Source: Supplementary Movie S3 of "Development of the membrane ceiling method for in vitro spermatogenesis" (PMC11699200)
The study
The authors build a culture device in which small pieces of mouse testis lie between a microporous membrane ceiling, through which medium reaches them, and an oxygen-permeable transparent base. They test materials and media, and whether the tissue can be imaged repeatedly over long culture. Tissue for culture came from 7-day-old transgenic GARN males.

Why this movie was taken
To follow the same point of one seminiferous tubule during culture on a PMP (4-polymethyl-1-pentene polymer) base. Green is Acr-GFP, a germ-cell reporter expressed from pachytene spermatocytes onward that labels the acrosome in spermatids. Red is H3.3-mCherry, which labels nuclei of haploid cells from step 11 spermatids to spermatozoa. Single merged panel from an inverted BioStation CT microscope, one image per day for 12 days (12 frames). The culture day of the first frame is not stated for the movie, and no clock or scale bar is visible in the frames supplied.

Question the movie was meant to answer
Can germ cell development be followed at one fixed place in a cultured tubule, and how do the green and red signals behave there over days?

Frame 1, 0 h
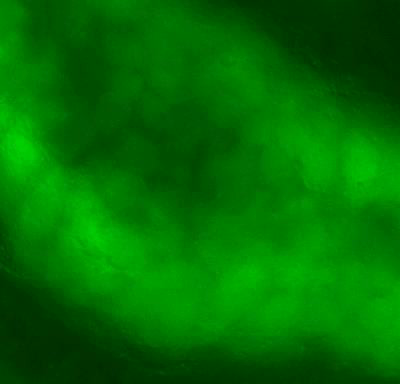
This seminiferous tubule is a tube of Sertoli cells that nurse germ cells from spermatogonia at the wall, through meiosis, to spermatids that are normally released into a central lumen. Peritubular cells wrap it, and the surrounding interstitium supplies Leydig-cell androgen. Two reporters mark progress: Acr-GFP switches on in pachytene spermatocytes and later concentrates in the spermatid acrosome, while H3.3-mCherry appears in nuclei only from step 11, as spermatids elongate. The experiment asks whether germ cells at one fixed spot can be followed through these transitions, fed through the membrane and oxygenated through the PMP base.

Many germ cells here have already reached at least pachytene, because Acr-GFP fills broad stretches of the tubule. The testis of a 10-day-old mouse still lacks Acr-GFP (PMC10079070), and this tissue was taken at 7 days, so this meiotic progress almost certainly happened in culture before filming began. Expression is patchy, strongest in clusters along the flanks, perhaps cohorts of germ cells developing together. Faint rounded bodies, probably germ cells or small groups of them, also lie in the dimmer middle, so it is not simply an empty lumen; Sertoli cytoplasm and non-expressing cells may account for the gaps. The mCherry channel is blank, without even tissue background, so the lack of H3.3-mCherry nuclei says little about step 11. Out-of-focus light hides acrosomes, so round spermatids cannot be distinguished from spermatocytes.

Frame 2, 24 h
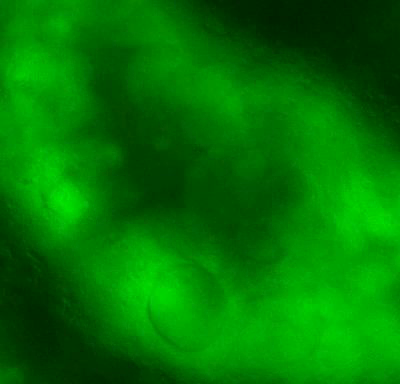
The germ cells hold Acr-GFP at nearly the level of a day ago, so this interval gives no clear evidence of rising expression. The whole tubule has been displaced by roughly a fifth of the field, and the bright clusters on the flank are probably the same cohorts carried with it. When the two days are matched for this displacement, the bright regions are only about 6% stronger and the dim ones unchanged, a difference that focus or display could produce.

A ring of expressing cells now surrounds a darker, better-bounded core. A lumen is possible, since Sertoli cells secrete fluid that can open one, but the core still contains a few faint rounded bodies, so labelled cells lie within it or at another depth. Sertoli cytoplasm or non-expressing cells could make up the rest. A smooth, round outline has also appeared over one flank, wide relative to the wall and so probably far larger than a germ cell. It could be a fluid vacuole in the epithelium, or a droplet or bubble between tissue and base.

H3.3-mCherry nuclei are not seen, but the mCherry channel remains blank, so the movie still says nothing firm about step 11 spermatids.

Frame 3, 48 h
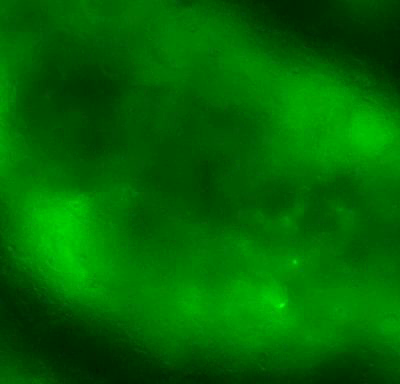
Some germ cells may now be packing Acr-GFP into compact bodies, as round spermatids do when proacrosomal vesicles fuse into an acrosome. A few sharp points, one with a short curved edge, stand out in and beside the lower wall, where the signal was only diffuse a day ago. Acrosomes are the hopeful reading, but their number is small and no cell outline surrounds them. Shrunken dying germ cells or GFP-rich debris taken up by Sertoli cells would look alike, and sharper focus there could also have revealed them.

The wall's diffuse Acr-GFP is weaker in many places than at 24 h, though clusters persist on both flanks. The tubule has returned to about its 0 h framing, where its overall signal is only slightly lower than it was then, so the dip need not mean germ-cell loss and the population seems broadly unchanged over two days. Small dim pockets beside faint bright patches now break up the inner wall, perhaps vacuoles or non-expressing cells. The large round outline is gone, so it was transient or left the focal plane. H3.3-mCherry nuclei are still not evident.

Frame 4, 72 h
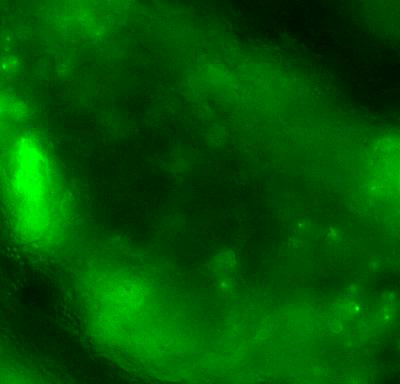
Some germ cells now look more like round spermatids, with Acr-GFP gathered into one or two compact spots on a faintly labelled, cell-sized body. Such spots have gone from a few to more than a dozen, in groups in the lower wall and near the far upper flank, and one lies beside a rounded body at the edge of the dim core. That pairing favours developing acrosomes over free debris, though dying cells or Sertoli-engulfed remnants remain possible. Sharper focus probably exposes some that were already there, so the count does not measure one day's differentiation.

The intensely bright cohort on the left flank need not be new expression: the tissue has shifted inward from that side, and yesterday's cluster probably now lies in the lower wall. The core is darker but contains faint rounded bodies, so if it is a lumen it is not simply empty; sloughed germ cells or cells at another depth could explain them. H3.3-mCherry nuclei are still not evident, so elongation to step 11 remains unshown.

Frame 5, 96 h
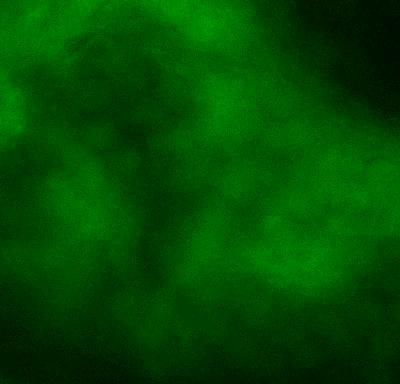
Germ cells through much of the tubule still hold Acr-GFP, so a pachytene-or-later population is present, but this frame cannot show whether the cells seen yesterday advanced. The pattern of clusters cannot be matched to that at 72 h by any simple displacement, unlike the first two daily steps, so a different depth or stretch of the tubule is probably in view. The compact spots read as possible acrosomes are no longer resolved, and only faint, soft-edged rounded bodies remain in and near the core. Such a change of view explains their absence better than spermatids all losing their acrosomes.

The intense left-flank cohort is replaced by a broad, faint patch. Those germ cells may have moved out of the field or focal plane; death or shedding is possible, but no fragments are visible to support it. The unlabelled surroundings have dimmed to about a third, so the general faintness is largely a change of exposure or display. Diffuse signal now crosses much of the formerly dark core, leaving irregular dim gaps. This probably comes from wall cells above or below the earlier plane, although cells moving inward could contribute, so the case for a stable open lumen is weaker. H3.3-mCherry nuclei remain undetected in a still blank mCherry channel.

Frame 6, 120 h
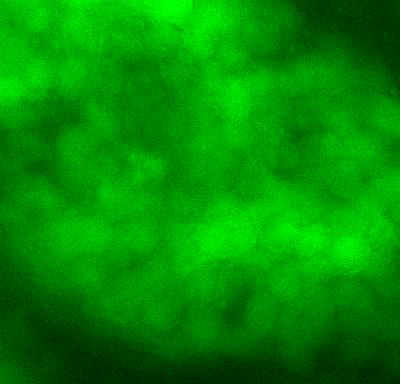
The germ cells have kept Acr-GFP across the whole width of the tubule, and yesterday's faintness was not a lasting loss of the population. Signal is much stronger almost everywhere, including the upper-left flank. More reporter per cell, or more cells reaching pachytene, could contribute, but such a uniform rise within a day, with some structure regained, probably owes much to focus or exposure.

Rounded bodies, perhaps single germ cells or small clusters, are again discernible along the lower wall, separated by narrow dim clefts. Unlabelled Sertoli cytoplasm between germ cells would produce this pattern, though small vacuoles would too. Labelled patches also occupy most of the former core, leaving only small dim pockets, so this plane gives little support for a wide open lumen; it may graze the wall instead.

Acr-GFP is spread through these bodies rather than gathered into compact spots, so the possible acrosomes of 72 h remain unconfirmed. H3.3-mCherry nuclei are still not evident.

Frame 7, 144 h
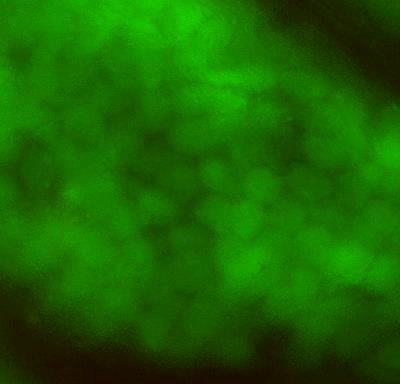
The germ cells still hold Acr-GFP across the tubule's width, now seen more clearly as separate rounded bodies in the core region as well as along the lower wall. Several are of similar size with dim clefts between them, which suits individual spermatocytes or round spermatids set in unlabelled Sertoli cytoplasm, though small clusters would look alike. Their presence makes this plane look like cell-filled epithelium rather than open lumen; the irregular dim pockets among them could be vacuoles, Sertoli cytoplasm or gaps left by lost cells. Acr-GFP remains spread through each body, with no convincing acrosomal spots.

The overall fall in Acr-GFP probably reflects exposure or display, since it is broad and the bright cohorts keep roughly their places.

A faint, nearly even mCherry-channel haze now covers the unlabelled surroundings as well as the tubule, so it is background, not H3.3-mCherry in nuclei. Its sudden arrival in a channel that had been blank means its display has changed, so mCherry brightness cannot be compared across this step.

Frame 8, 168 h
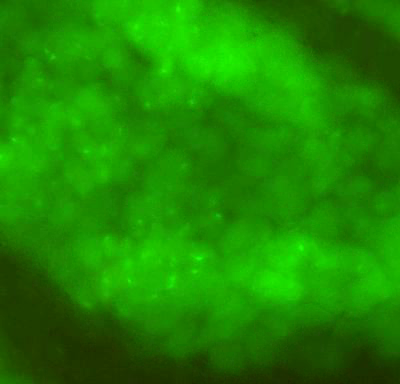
Compact Acr-GFP bodies are back, now scattered through the upper flank, left side and lower wall, with a few at the edge of the dim core. This is the pattern expected if some germ cells have become round spermatids and are gathering the reporter into acrosomes. About twenty stand out where essentially none did a day ago, and several sit on fainter, roughly cell-sized labelled bodies, as at 72 h. Blur alone does not readily explain yesterday's lack, because rounded cell bodies were resolved nearly as well then. Either acrosomes have become compact since, or a spermatid-bearing layer has come into the focal plane; one image a day cannot separate these, so differentiation cannot be dated to this interval. Without caps or nuclei to see, dying cells or GFP-containing or autofluorescent lysosomes in Sertoli cells remain alternatives.

The germ-cell population persists, but the stronger Acr-GFP is not clear evidence of new expression, since the unlabelled surroundings brightened too. The mCherry-channel haze is also general, with no discrete H3.3-mCherry nuclei, so step 11 remains unshown. The core is dim but still holds faint rounded bodies, so an open lumen is unproven.

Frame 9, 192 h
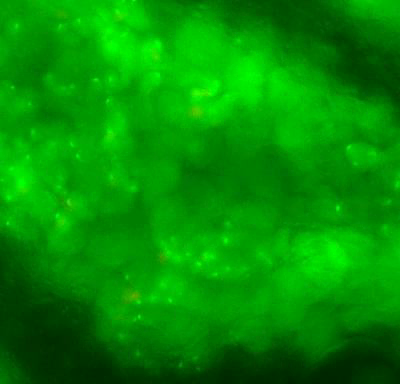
Some germ cells may now have reached step 11 or later: discrete mCherry spots appear for the first time, roughly ten of them in the upper flank, left side and lower wall. If they are real H3.3-mCherry nuclei, these spermatids are elongating and condensing their chromatin. In mice, step 11 comes roughly a week or slightly more after meiosis, so such cells would have been haploid around the start of filming, which would support the early acrosome reading.

Compact Acr-GFP bodies are also more numerous and sharper, with some mCherry spots close beside them, as expected for a nucleus and its acrosome. However, the spots are blurred, without a resolved elongated head, so autofluorescent lysosomes in Sertoli cells or dying cells remain possible. The mCherry haze has gone and focus has improved, so these nuclei could have been hidden before; this is first detection, not dated onset. The core remains dim, with no clear sign of sperm release.

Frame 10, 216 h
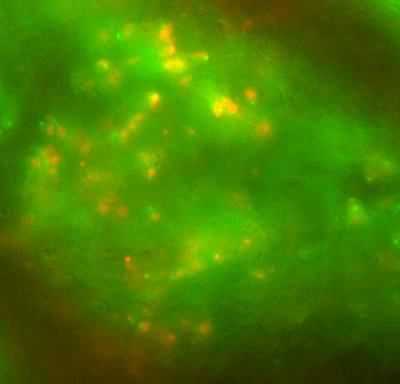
Many more germ cells now carry compact mCherry signal, as expected if a cohort of spermatids has passed step 11 and loaded H3.3-mCherry into condensing nuclei. Discrete spots have risen from roughly ten to several dozen, concentrated in the upper flank and left side, with fewer in the lower wall and very few to the right. They lie in the same general regions as yesterday's faint spots, but the positions do not match closely enough to say that the same cells have brightened. Their clustering suits sister spermatids, known to mature in step through cytoplasmic bridges.

The mCherry haze outside the tubule has also risen, so changed display or exposure, along with focus, inflates the one-day gain. Most spots are round and blurred, without resolved sperm heads, and the brightest on the upper flank merge into irregular masses. Many also carry GFP-channel signal, and compact Acr-GFP spots lie beside mCherry ones more often than chance would place them. Acrosome beside nucleus is the mark of step 11 and later spermatids in this reporter combination (PMC10079070), although autofluorescent lysosomes in Sertoli cells or dying cells could contribute. Separate Acr-GFP bodies are fewer, probably because focus differs. No spermatid release is evident.

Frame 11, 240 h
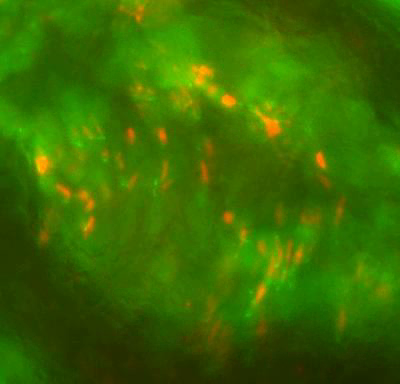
Spermatids in this tubule have elongated: of several dozen mCherry bodies, about half are now rods at least nearly twice as long as wide, many tapered, against about one in eight at least twice as long as wide yesterday. This is the shape expected for H3.3-mCherry in condensed nuclei at step 11 or later. Lysosomes or dying cells would not readily give such similar, aligned shapes, so this is the strongest evidence yet for elongating spermatids. The rods in the lower wall lie side by side, almost parallel, pointing between wall and core, with fine Acr-GFP specks among them and at some wall-facing ends. That fits acrosome-capped heads held in Sertoli cell recesses, tips toward the wall, as in normal testis. Over the tubule as a whole the alignment is looser.

Nuclear reshaping takes days, and the tissue and focus have shifted, so many rods were probably already elongated but blurred or outside yesterday's plane. The total number of mCherry bodies has changed little, so what is new is mainly resolved shape. The bright irregular masses on the upper flank, present yesterday too, could be overlapping heads or degenerating, engulfed cells. The core is darker and bordered by rods, making a lumen more plausible, but release of sperm into it is not shown.

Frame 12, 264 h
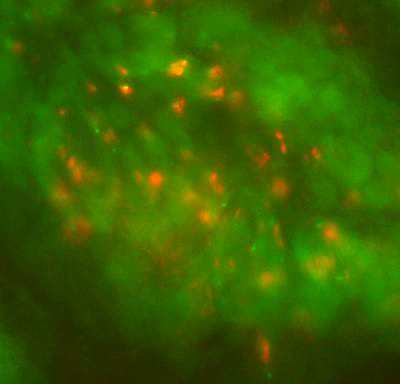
The tubule still holds spermatids at step 11 or later, with several dozen H3.3-mCherry bodies persisting, but their ordered arrangement is no longer visible. The side-by-side rods in the lower wall have given way to scattered, mostly rounded or irregular bodies, with only a few slender rods, chiefly beside the dim core and in the lower wall. Elongated nuclei do not normally become round again, so these are probably other cells, heads seen end-on or blurred heads after tissue shift and refocusing.

Some loss is possible: spermatids that fail to develop or release are known to be engulfed by Sertoli cells, and the larger bodies with overlapping mCherry and GFP-channel signal would suit such remnants. Clumped heads or autofluorescence would too.

Fine Acr-GFP specks remain near some rods, consistent with acrosomes, and diffuse Acr-GFP suggests that younger germ cells persist. mCherry bodies surround a smaller dim core, but no free sperm appear there, so the movie supports elongation without showing release.

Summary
Sertoli cells hold and nurse germ cells as they pass through meiosis and become spermatids, while medium through the membrane and oxygen through the base replace a blood supply. Acr-GFP already filled much of the tubule at 0 h, so many germ cells had reached at least pachytene. Compact Acr-GFP spots at 72 h, again at 168 h and more numerous at 192 h, suggest round spermatids assembling acrosomes, although dying cells or lysosomes could look similar. Rounded Acr-GFP bodies, faint in the dim core from the start and clearest at 144 h, argue against a lasting open lumen in the planes imaged. Discrete mCherry spots were first detected at 192 h, most with a compact Acr-GFP spot beside them, and rose to several dozen by 216 h. At 240 h about half of the mCherry bodies were rods, many tapered, with a group lying side by side between wall and core, the best evidence for elongated spermatids. By 264 h mCherry persisted, but most bodies were rounded or irregular and the alignment was no longer visible. Acr-GFP remained throughout; sperm release was not seen.

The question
The movie answers this partly. One tubule could be imaged for 11 days, and its germ cells progress from Acr-GFP alone (0 h) through compact spots (72, 168 and 192 h) to H3.3-mCherry nuclei (192–216 h) and aligned rods (240 h). The Acr-GFP pattern at 96 h cannot be matched to that at 72 h, so the earlier spots may belong to a different depth or stretch of the tubule from the spermatids seen later. Acr-GFP persists but fluctuates without a reliable trend; mCherry appears late, then stays at several dozen bodies. Individual cells cannot be traced, because tissue shifts and focus changes between daily images. The mCherry channel is blank until 120 h and its display changes later (background at 144 and 168 h, none at 192 h), which prevents exact dating of onset or reliable intensity measurements. The 264 h frame leaves the spermatids' fate unresolved.

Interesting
1. At 240 h, nearly parallel rods in the lower wall pointed between wall and core, some with Acr-GFP specks at wall-facing ends. Sertoli cells may still orient spermatid heads in culture. I am moderately confident; confocal imaging with actin or espin and acrosome staining would test for the Sertoli–spermatid anchoring junctions.

2. Large, irregular bodies with overlapping mCherry and GFP-channel signal were present from 216 h to 264 h. They could be failed spermatids being engulfed by Sertoli cells, but clumped heads or autofluorescence are possible. My confidence is low. TUNEL, LAMP1 and Sertoli-cell staining, with reporter-free tissue as control, would separate these; z-stacks every few hours could show engulfment.

3. At 216 h mCherry clustered along the upper flank and left side, with very few spots to the right, but by 240 h about a quarter of the bodies lay there. Sister cells may mature in patches, one later than another, or oxygen, nutrients or Sertoli support may vary locally. My confidence is low, because focus and position also vary. Whole-tubule z-stacks, sparse lineage labelling and staining for intercellular bridges (TEX14) would test clonality; changing oxygen supply would test the local environment.

